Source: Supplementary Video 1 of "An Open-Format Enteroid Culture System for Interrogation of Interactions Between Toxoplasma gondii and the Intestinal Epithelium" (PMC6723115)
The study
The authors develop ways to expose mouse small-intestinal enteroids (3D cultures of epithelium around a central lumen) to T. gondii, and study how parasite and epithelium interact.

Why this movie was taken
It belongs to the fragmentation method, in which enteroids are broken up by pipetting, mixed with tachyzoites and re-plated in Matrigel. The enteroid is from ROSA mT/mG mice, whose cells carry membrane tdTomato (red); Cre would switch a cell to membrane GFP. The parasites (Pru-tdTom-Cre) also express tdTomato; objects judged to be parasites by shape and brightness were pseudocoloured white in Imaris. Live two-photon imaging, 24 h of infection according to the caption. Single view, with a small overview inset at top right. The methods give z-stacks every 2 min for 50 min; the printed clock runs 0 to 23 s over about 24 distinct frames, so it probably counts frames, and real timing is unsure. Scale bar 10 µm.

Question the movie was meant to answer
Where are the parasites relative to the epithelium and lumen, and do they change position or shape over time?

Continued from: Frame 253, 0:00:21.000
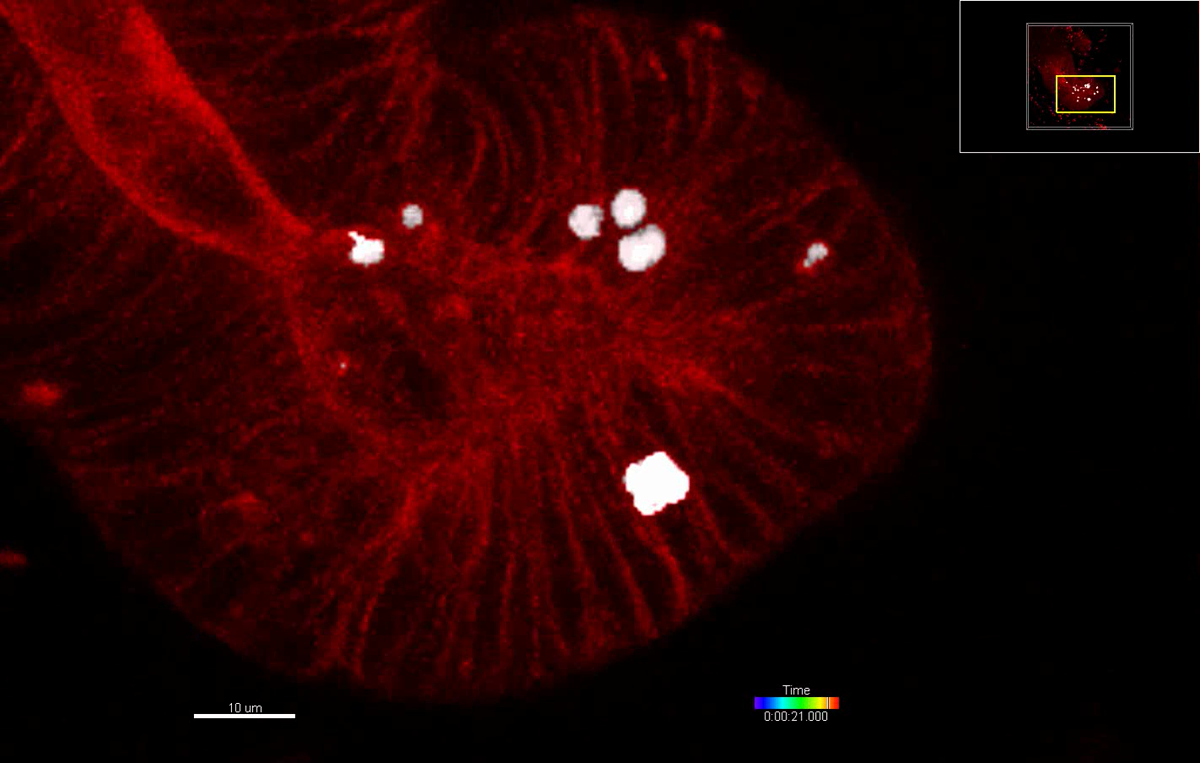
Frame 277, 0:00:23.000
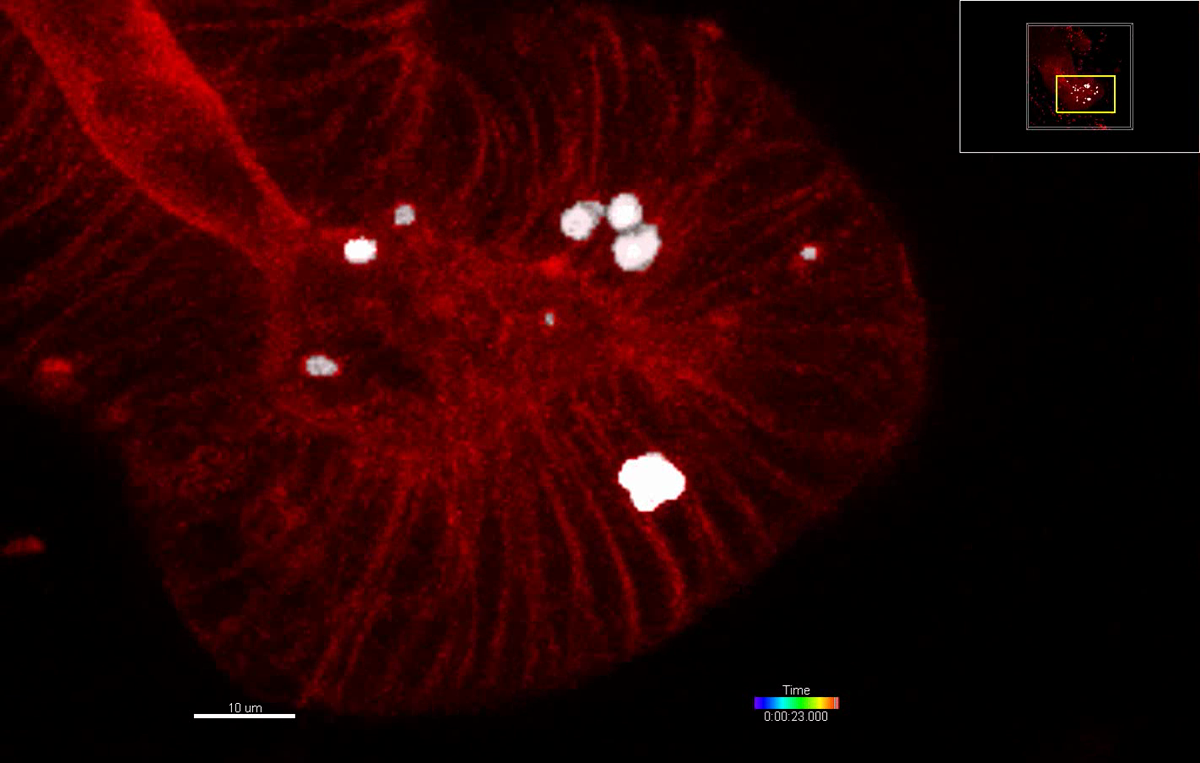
The flank parasite reappears, supporting the idea that it had left the section rather than died. A labelled body about 3 µm long replaces the tiny spot, then lies about 2 µm back toward the basal side. The curved apical membrane beside it shifts the same way, so it is probably carried along, and the dark space around it still suggests a lumenal pocket.

The basal contour on that flank draws inward again, taking the basal tdTomato body about 3 µm with it, while the multilobed cluster shifts only about 0.5 µm. The epithelium may be contracting locally, or the section may be tilting.

A small dim body joins the apical trio and persists, and another labelled speck appears in the bud's axis; both probably entered the section, as division would be too slow. Overall, the movie shows parasites near the apical surface and within the epithelium, mostly lodged, but proves neither gliding, invasion nor replication.

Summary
The enteroid's columnar epithelium surrounds a lumen narrowing into a crypt-like bud, and membrane tdTomato marks its lateral and apical borders. Tachyzoites normally glide, actively invade and replicate inside vacuoles. Fragmentation opened the epithelium to them, and by clock 0 it looks closed and polarised, with putative parasites near apical surfaces and deeper among the cells.

Most parasites travel with the tissue, as lodged parasites would. The multilobed cluster stays within the epithelium throughout: until about 9 it sits in one tapered cell outline, and from 12 a lateral membrane leads into its basal edge. Apical bodies draw together between 0 and 5 as the bud tip draws in, bend into an arch around 7, and then stay close. The clearest displacement is the flank parasite's: it lies in the epithelium at 12, crosses the line of the apical border in a jump of about 7 µm by 15, and lies beside a dark lumenal space at 18. It fades near 21 and reappears by 23.

Rounded cell profiles come and go, and the flank's basal contour notches by 5 to 7 µm around 12 and recovers by 15, reflecting tissue deformation, a shifting optical section, or both.

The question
Partly answered. Clocks 0, 12 and 23 place putative parasites along the apical border and within the epithelium. The multilobed cluster is probably intracellular, but a single view cannot separate inside a cell from between cells, or apical surface from lumen. Clocks 15 to 23 suggest one parasite in a lumenal pocket.

Positions do change: the apical bodies approach by 5, and the flank parasite changes sides of the apical border between 12 and 15; afterwards it moves mostly with the tissue. Outlines also change, but tilt, section shift and pseudocolour threshold could explain this. Gliding, invasion, egress and replication are not shown. The 24 frames fit the stated 2 min interval, but the printed clock does not report it, so speeds remain unreliable.

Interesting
First, the flank parasite appears to cross the apical border toward the lumen (12–15). This could be motility, egress, or release with a shed host cell. The paper's other movie shows an infected cell extruded into the lumen, but there a rounded host cell body is visible and here none is seen. Confidence is low, because a different parasite may have entered the section. Track it in full z-stacks with an apical marker, and compare motility-blocked parasites.

Second, the multilobed cluster stays compact within the epithelium and never visibly disperses. It could be one vacuole holding several tachyzoites, or parasites in neighbouring cells; the membrane leading into its base later on keeps the second possibility open. Confidence is moderate that it is lodged, low that it is one vacuole. Stain for GRA proteins on the vacuole membrane and IMC1 outlining individual parasites.

Third, the main apical bodies draw from about 8 to 4 µm apart by 5, then remain grouped. They could share a favoured entry site, have been gathered by shortening of the bud, or be vacuoles in adjacent cells. Confidence is low to moderate, given section shifts. Map many enteroids in 3D with junction and cell-type markers, using inside–outside parasite staining to identify invaded cells.

